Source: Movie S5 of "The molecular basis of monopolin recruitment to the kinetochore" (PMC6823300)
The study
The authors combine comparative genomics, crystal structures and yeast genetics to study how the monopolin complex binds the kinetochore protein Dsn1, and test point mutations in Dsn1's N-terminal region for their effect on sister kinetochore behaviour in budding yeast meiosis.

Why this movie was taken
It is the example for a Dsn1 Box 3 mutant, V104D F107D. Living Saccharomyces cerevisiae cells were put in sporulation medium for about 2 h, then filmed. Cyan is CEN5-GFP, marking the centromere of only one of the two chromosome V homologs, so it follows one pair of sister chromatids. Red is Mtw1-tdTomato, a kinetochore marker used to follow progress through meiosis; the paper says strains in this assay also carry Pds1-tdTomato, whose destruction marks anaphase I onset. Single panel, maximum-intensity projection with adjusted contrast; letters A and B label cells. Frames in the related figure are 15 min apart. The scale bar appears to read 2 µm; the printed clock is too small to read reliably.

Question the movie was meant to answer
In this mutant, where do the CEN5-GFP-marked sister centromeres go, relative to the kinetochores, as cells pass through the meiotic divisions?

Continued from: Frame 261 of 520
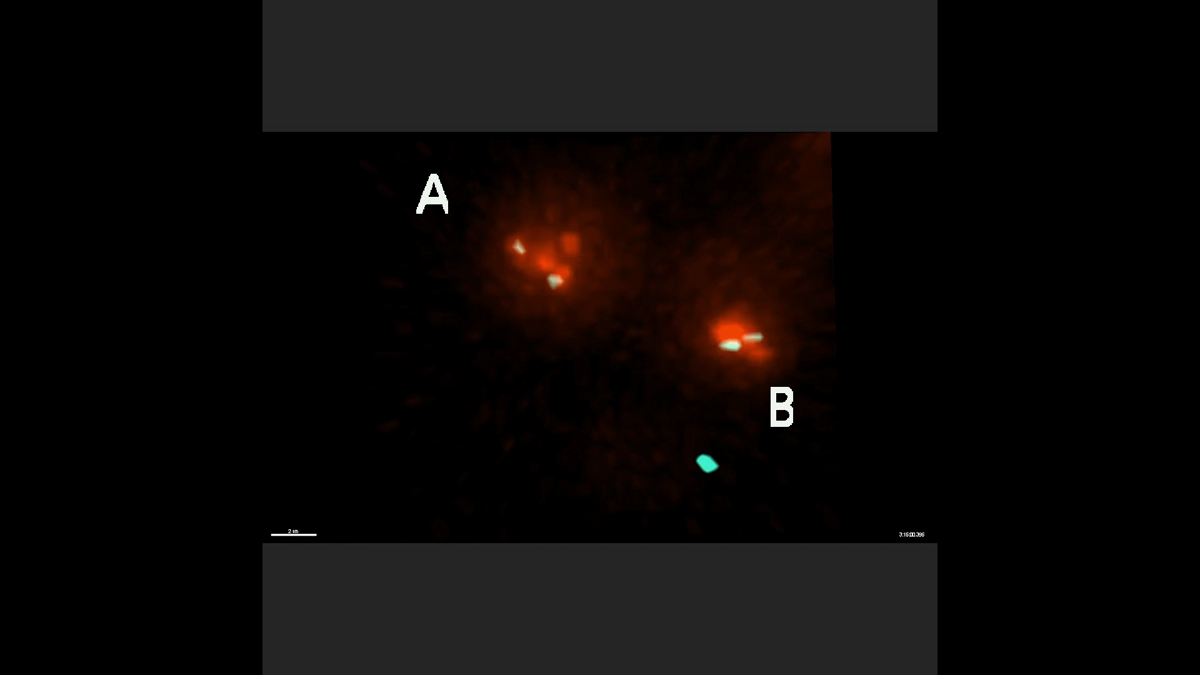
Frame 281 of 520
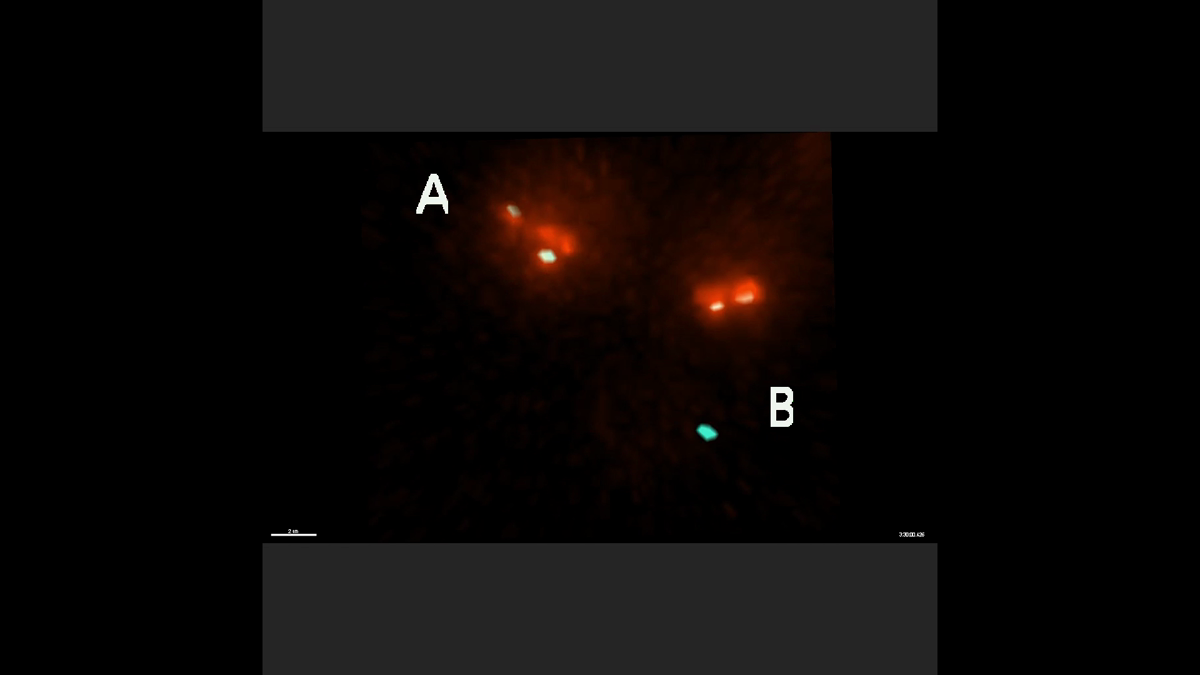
Cell B now has one tagged sister centromere at each of its two kinetochore masses, which fits meiosis I having sent the sisters to opposite poles but does not prove it. By 3 h 30 min the masses are about 1.4 µm apart and more alike in brightness, and each has its own CEN5-GFP focus along one edge. If these are the two meiosis I sets, the clearer pairing supports the first reading at 2 h 45 min and means that a second focus was hidden or undetected at 3 h. Sisters that had shared a pole and were now stretched on one meiosis II spindle would lie a similar distance apart, however. The broader mass may be lengthening as a meiosis II spindle forms, but cell B has not yet resolved into four patches.

Cell A still appears to have about four Mtw1 patches, two close together and two outlying. Its CEN5-GFP foci remain with the outlying patches, about 2.5 µm apart. The persistence of this layout fits two meiosis II spindles, each holding one tagged sister, though which patches share a spindle is uncertain. The small increase in spacing is not clear evidence of anaphase II.

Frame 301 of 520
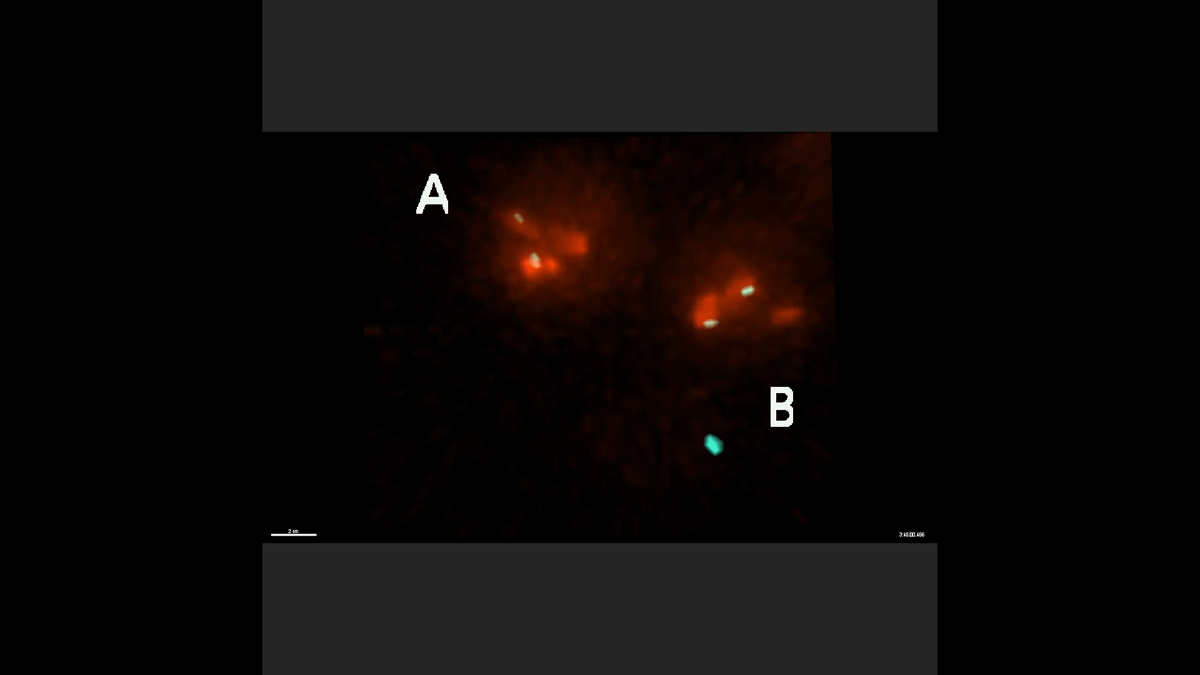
Cell B has probably now moved into meiosis II, perhaps anaphase II, with its tagged sister centromeres on different kinetochore groups. By 3 h 45 min its two adjoining Mtw1 masses have spread into three resolved patches, one elongated and possibly two unresolved groups. The CEN5-GFP foci have separated from about 1.3 to 2.2 µm, and the new outlying patch carries none. This fits two spindles with one tagged sister each: a lone chromatid has no sister to pull against, so it should end up at just one pole of its spindle. One spindle pulling both sisters apart would also widen their spacing, so this frame does not decide between them. The dimmer tdTomato signal could reflect Pds1 destruction, but kinetochores dispersing or leaving focus would also lower it.

Cell A's roughly four patches have rearranged: two bright ones now lie about 1 µm apart, one with a CEN5-GFP focus, while the other focus stays on a faint outlying streak. Its foci are about 2 µm apart, so sister separation persists without widening, and the spindle pairing remains uncertain. The lower cell keeps one focus.

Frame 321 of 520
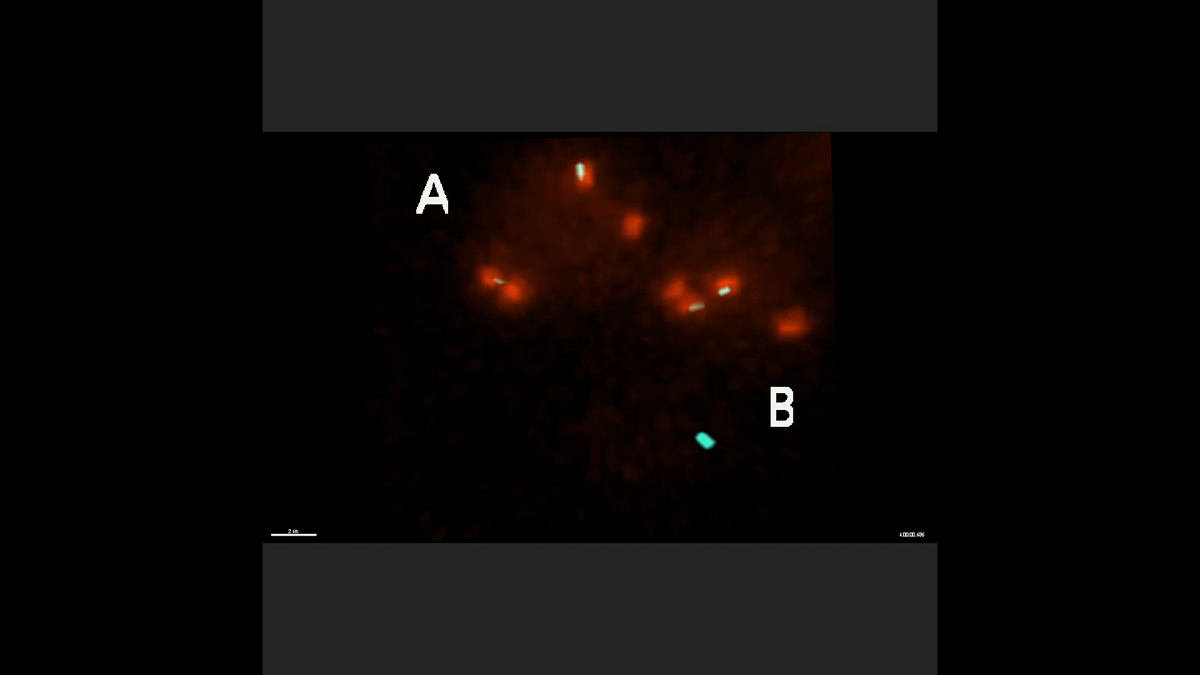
Cell A has probably gone through anaphase II, its kinetochores separating into four compact masses with the tagged sisters still far apart. By 4 h the four patches that were crowded together have spread out, and the CEN5-GFP foci have moved from about 2 to 6 µm apart. One focus sits on the uppermost mass, while the other lies between two masses only about 1.2 µm apart, so its own pole is unclear. Those neighbours could be one short spindle's poles or the adjoining ends of two elongated ones. The weaker nuclear haze fits Pds1 destruction.

Cell B now also shows about four masses: its elongated patch has become two-lobed and its outlying one is brighter and more compact, which strengthens the case for anaphase II. Its CEN5-GFP foci remain on different masses, though about 1.5 µm apart instead of 2.2 µm, probably because lone chromatids on separate spindles can end at neighbouring poles. The lower cell still has one focus.

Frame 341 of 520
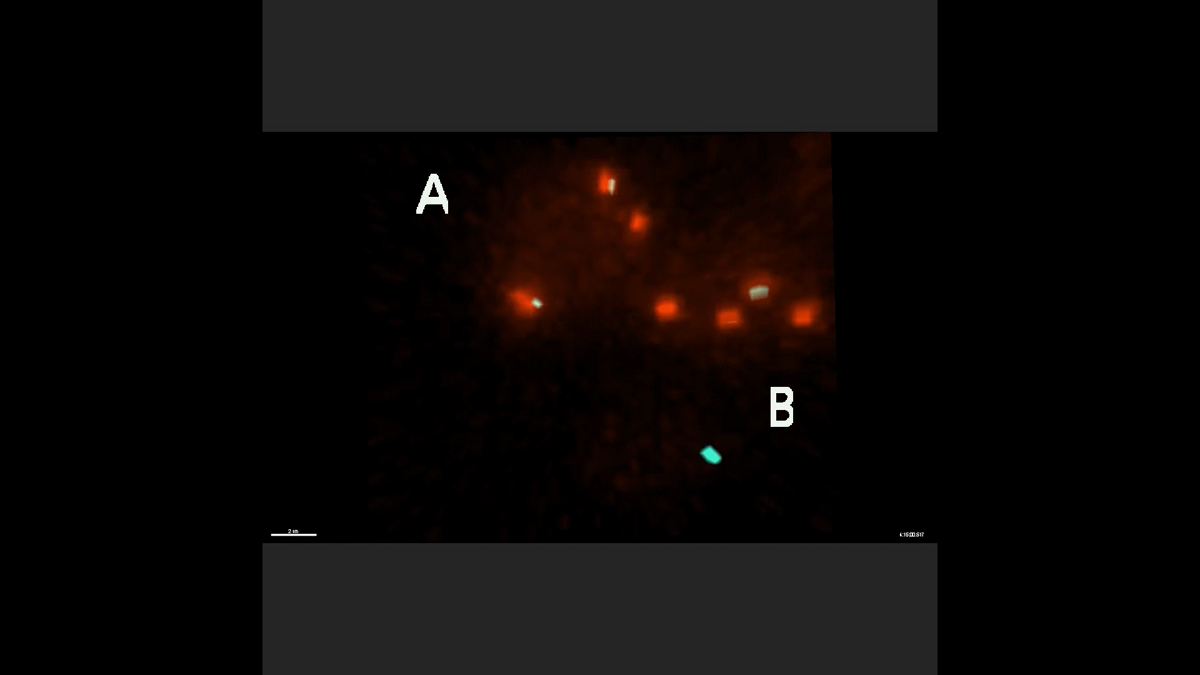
Cell B has probably completed anaphase II, and its tagged sister centromeres still appear to lie with different kinetochore sets. By 4 h 15 min its Mtw1 signal forms four compact, well-separated masses, and the two lobes that lay about 1 µm apart are now roughly 2.8 µm apart. This strengthens the earlier anaphase II reading, with tight clusters as expected of kinetochores gathered at spindle poles. One mass carries a bright CEN5-GFP focus; its neighbour keeps only a faint sliver where the dimmer focus was, so the second sister's position is less certain, perhaps because that centromere has moved out of focus.

In cell A the sisters remain about 6 µm apart, each beside a different kinetochore mass. Only three masses now resolve: the two close neighbours have become one elongated signal, more likely two poles overlapping in projection than kinetochores rejoining. The sisters' separation has therefore held. The lower cell keeps one focus.

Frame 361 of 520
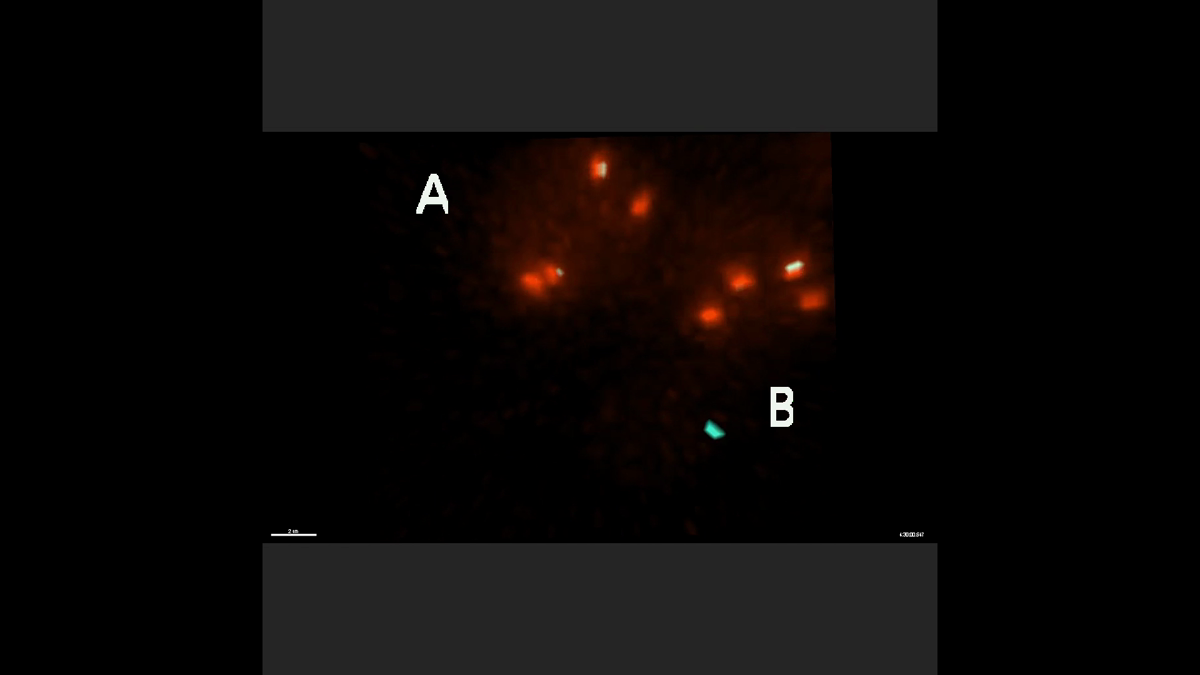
Both cells now probably hold four post-meiotic kinetochore sets, with no sign that the tagged sisters have reunited by 4 h 30 min. In cell A, the elongated signal has resolved again into two compact Mtw1 masses about 1 µm apart, supporting the idea that two poles had overlapped in projection. One CEN5-GFP focus lies beside the inner of these masses, which now makes its pole clearer, while the other stays on the uppermost mass about 5 µm away.

In cell B the four masses have rearranged, probably as the nuclei shift or the cell rolls. A bright CEN5-GFP focus sits on one mass and a faint trace on another about 2.5 µm away. That trace has persisted, so the second sister is probably still there but dim or out of focus. The lower cell's single focus has shifted about 1 µm in the same direction as cell A's masses, so some of this movement is drift.

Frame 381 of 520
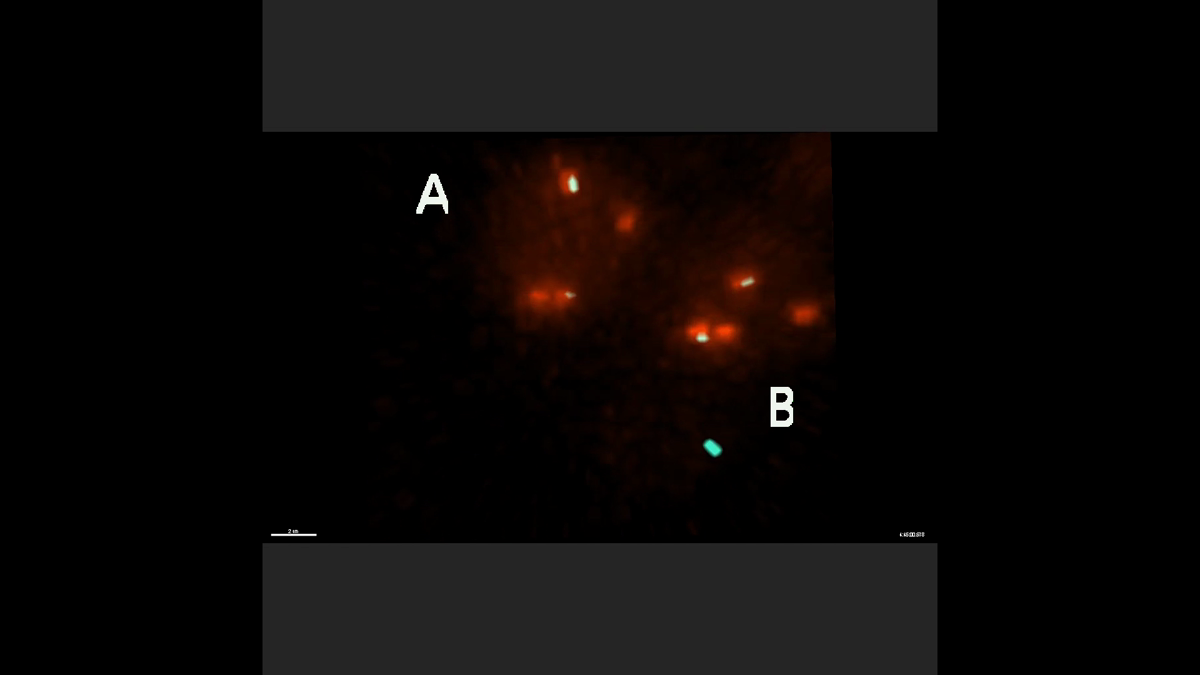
Cell B's second tagged sister is now clearly visible, so both cells appear to end meiosis II with the CEN5-GFP sisters in different kinetochore sets. By 4 h 45 min cell B has two distinct CEN5-GFP foci, each against its own Mtw1 mass and about 3 µm apart, while the other two masses carry none. This supports the idea that the faint trace was a centromere dim or out of focus, not one that had been lost or had rejoined its sister. The four masses have changed arrangement, with two now about 1 µm apart, probably because the haploid nuclei shifted or the cell rolled; I cannot match each mass to its predecessor.

In cell A the sisters remain about 5 µm apart on separate masses. Its Mtw1 signal is dimmer, perhaps from bleaching or focus. Most of its displacement matches the lower cell's single focus, so it is probably drift.

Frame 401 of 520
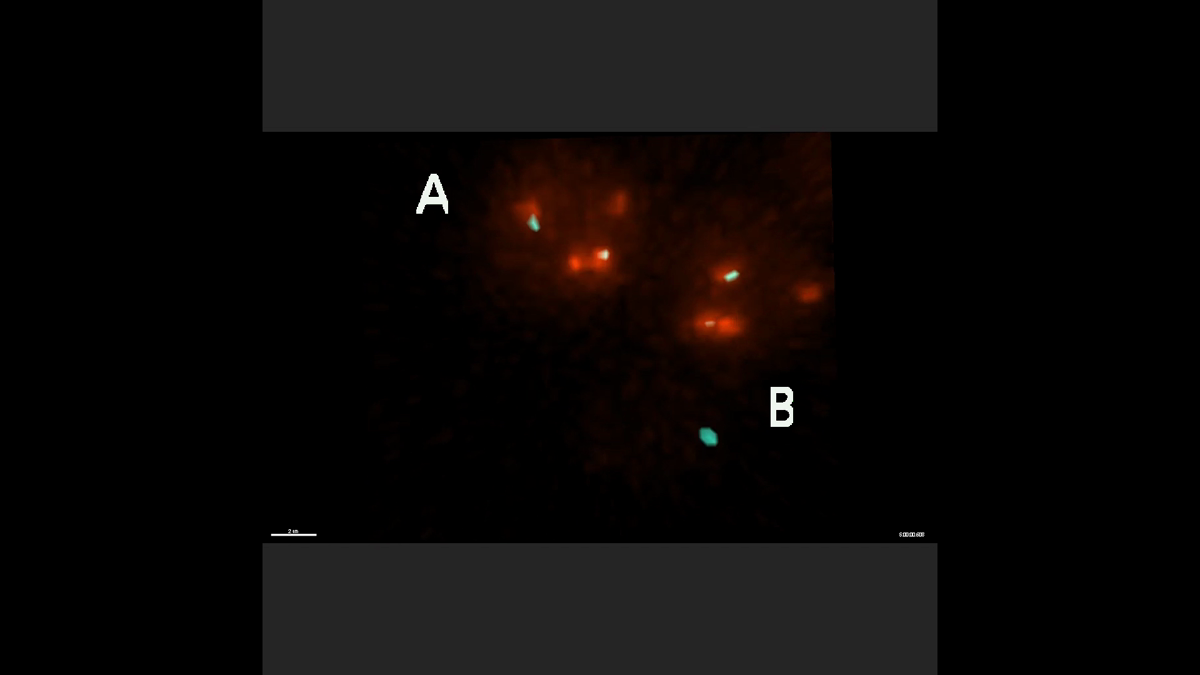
The two tagged sisters remain in separate kinetochore sets in both cells at 5 h, so the meiotic products now shift position without changing their contents. In cell A the four Mtw1 masses have regrouped more closely. The CEN5-GFP foci are about 3.4 µm apart instead of 5, one beside an outlying mass and one on a member of the close pair. The masses moved in different directions, and farther than the lower cell's roughly 0.5 µm drift, so cell A probably rolled or its nuclei are being repositioned, perhaps as spores are packaged; spore walls are not labelled here.

Cell B keeps its four-mass layout, with foci about 2.3 µm apart. The lower one is dimmer, as before when it was probably out of focus.

Two tagged sets out of four is also what normal meiosis produces, so this endpoint cannot reveal the Box 3 defect. That evidence rests on the sisters having parted at anaphase I, which was clearer in cell A.

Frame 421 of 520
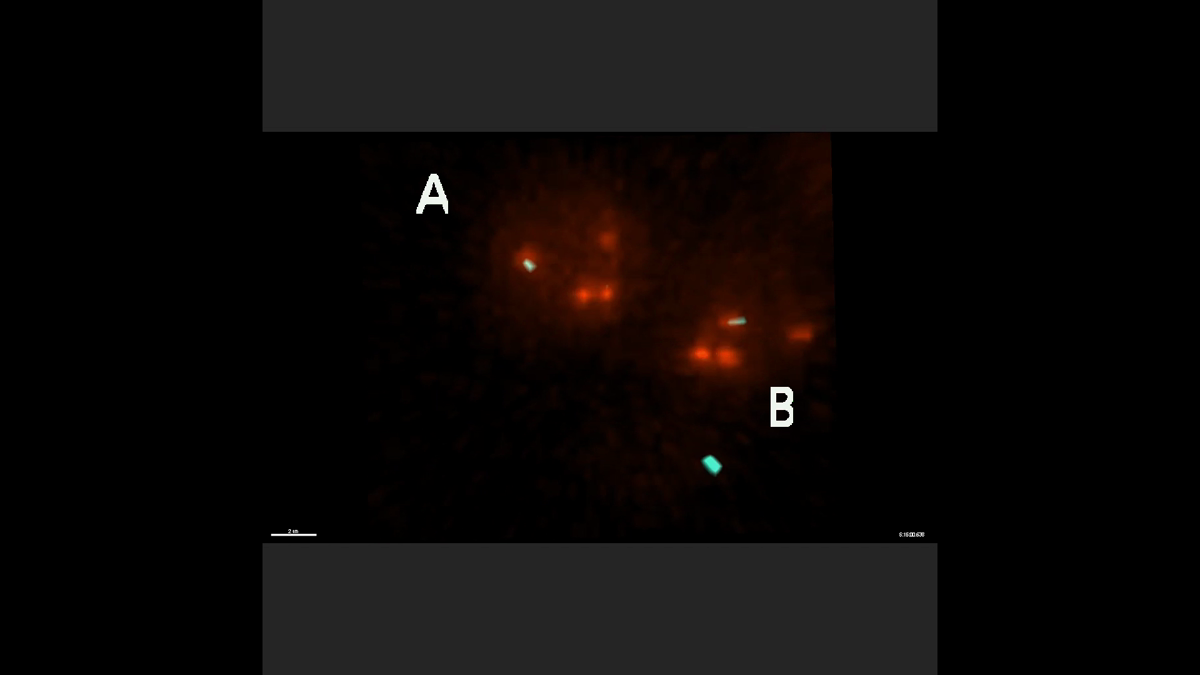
Both cells keep their four post-meiotic kinetochore sets at 5 h 15 min, and the nuclei have not visibly divided or rejoined. All the Mtw1 masses in A and B have moved about 1.4 to 2 µm the same way, as has the lower cell's focus by about 1.3 µm, so most of this is drift, with a small remainder that could be nuclei settling or cells tilting.

One tagged sister remains clear in each cell, beside the outlying mass in A and the upper mass in B. The other has faded: a barely visible trace remains on one of A's close pair, and none is evident on B's pair. Because the second focus weakened in both cells at the same time, while its Mtw1 mass remained, a focus change or a signal near the display threshold is more likely than loss of the centromere. In B the same centromere dimmed and returned earlier. Neither remaining focus shows that the sisters have reunited.

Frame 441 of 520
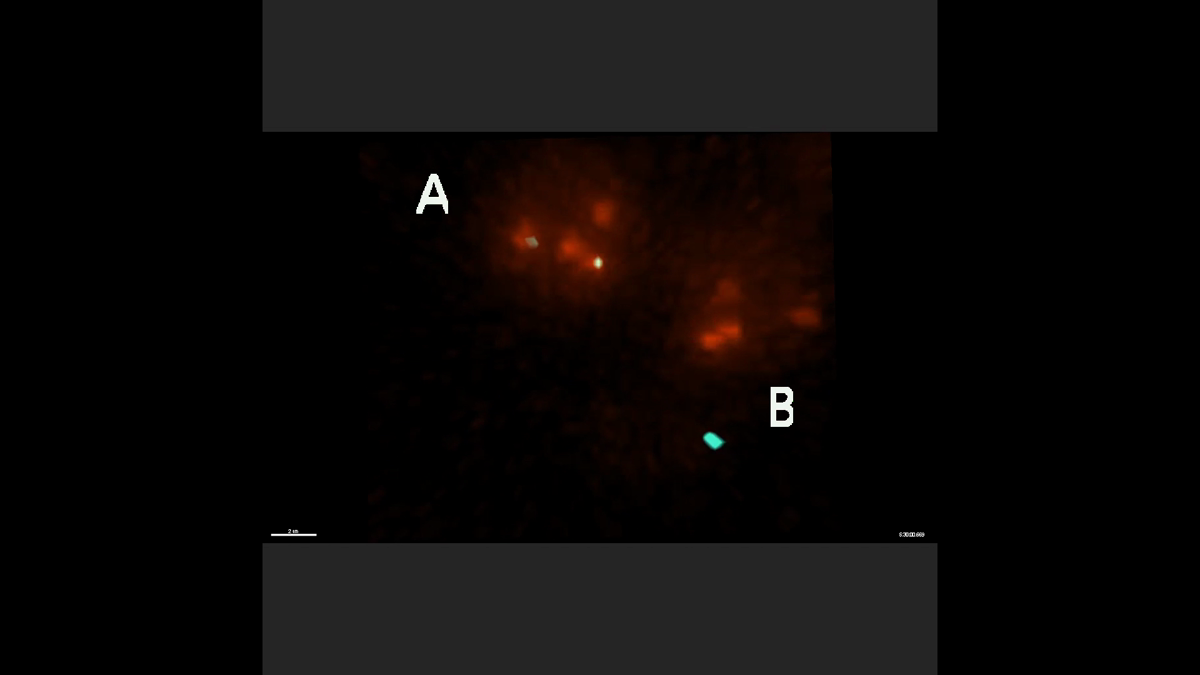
Cell A's tagged sisters are still in separate kinetochore sets at 5 h 30 min, which confirms that its second centromere had not been lost. The CEN5-GFP focus that had faded to a trace is bright again on the same member of the close Mtw1 pair, about 3 µm from its sister, which is now the dimmer one. This exchange of brightness fits the two nuclei lying at different depths and shifting relative to the focal planes.

In cell B neither CEN5-GFP focus is visible, though all four Mtw1 masses remain, so this frame says nothing new about where its sisters are. Its centromeres are probably below the display threshold rather than gone.

The Mtw1 masses look dimmer and softer in both cells. Kinetochores could be loosening from the poles after meiosis II, but defocus or bleaching is as likely. Most of their movement matches the lower cell's drift of about 1 µm, although A's close pair moved somewhat farther, so its nuclei are probably still settling.

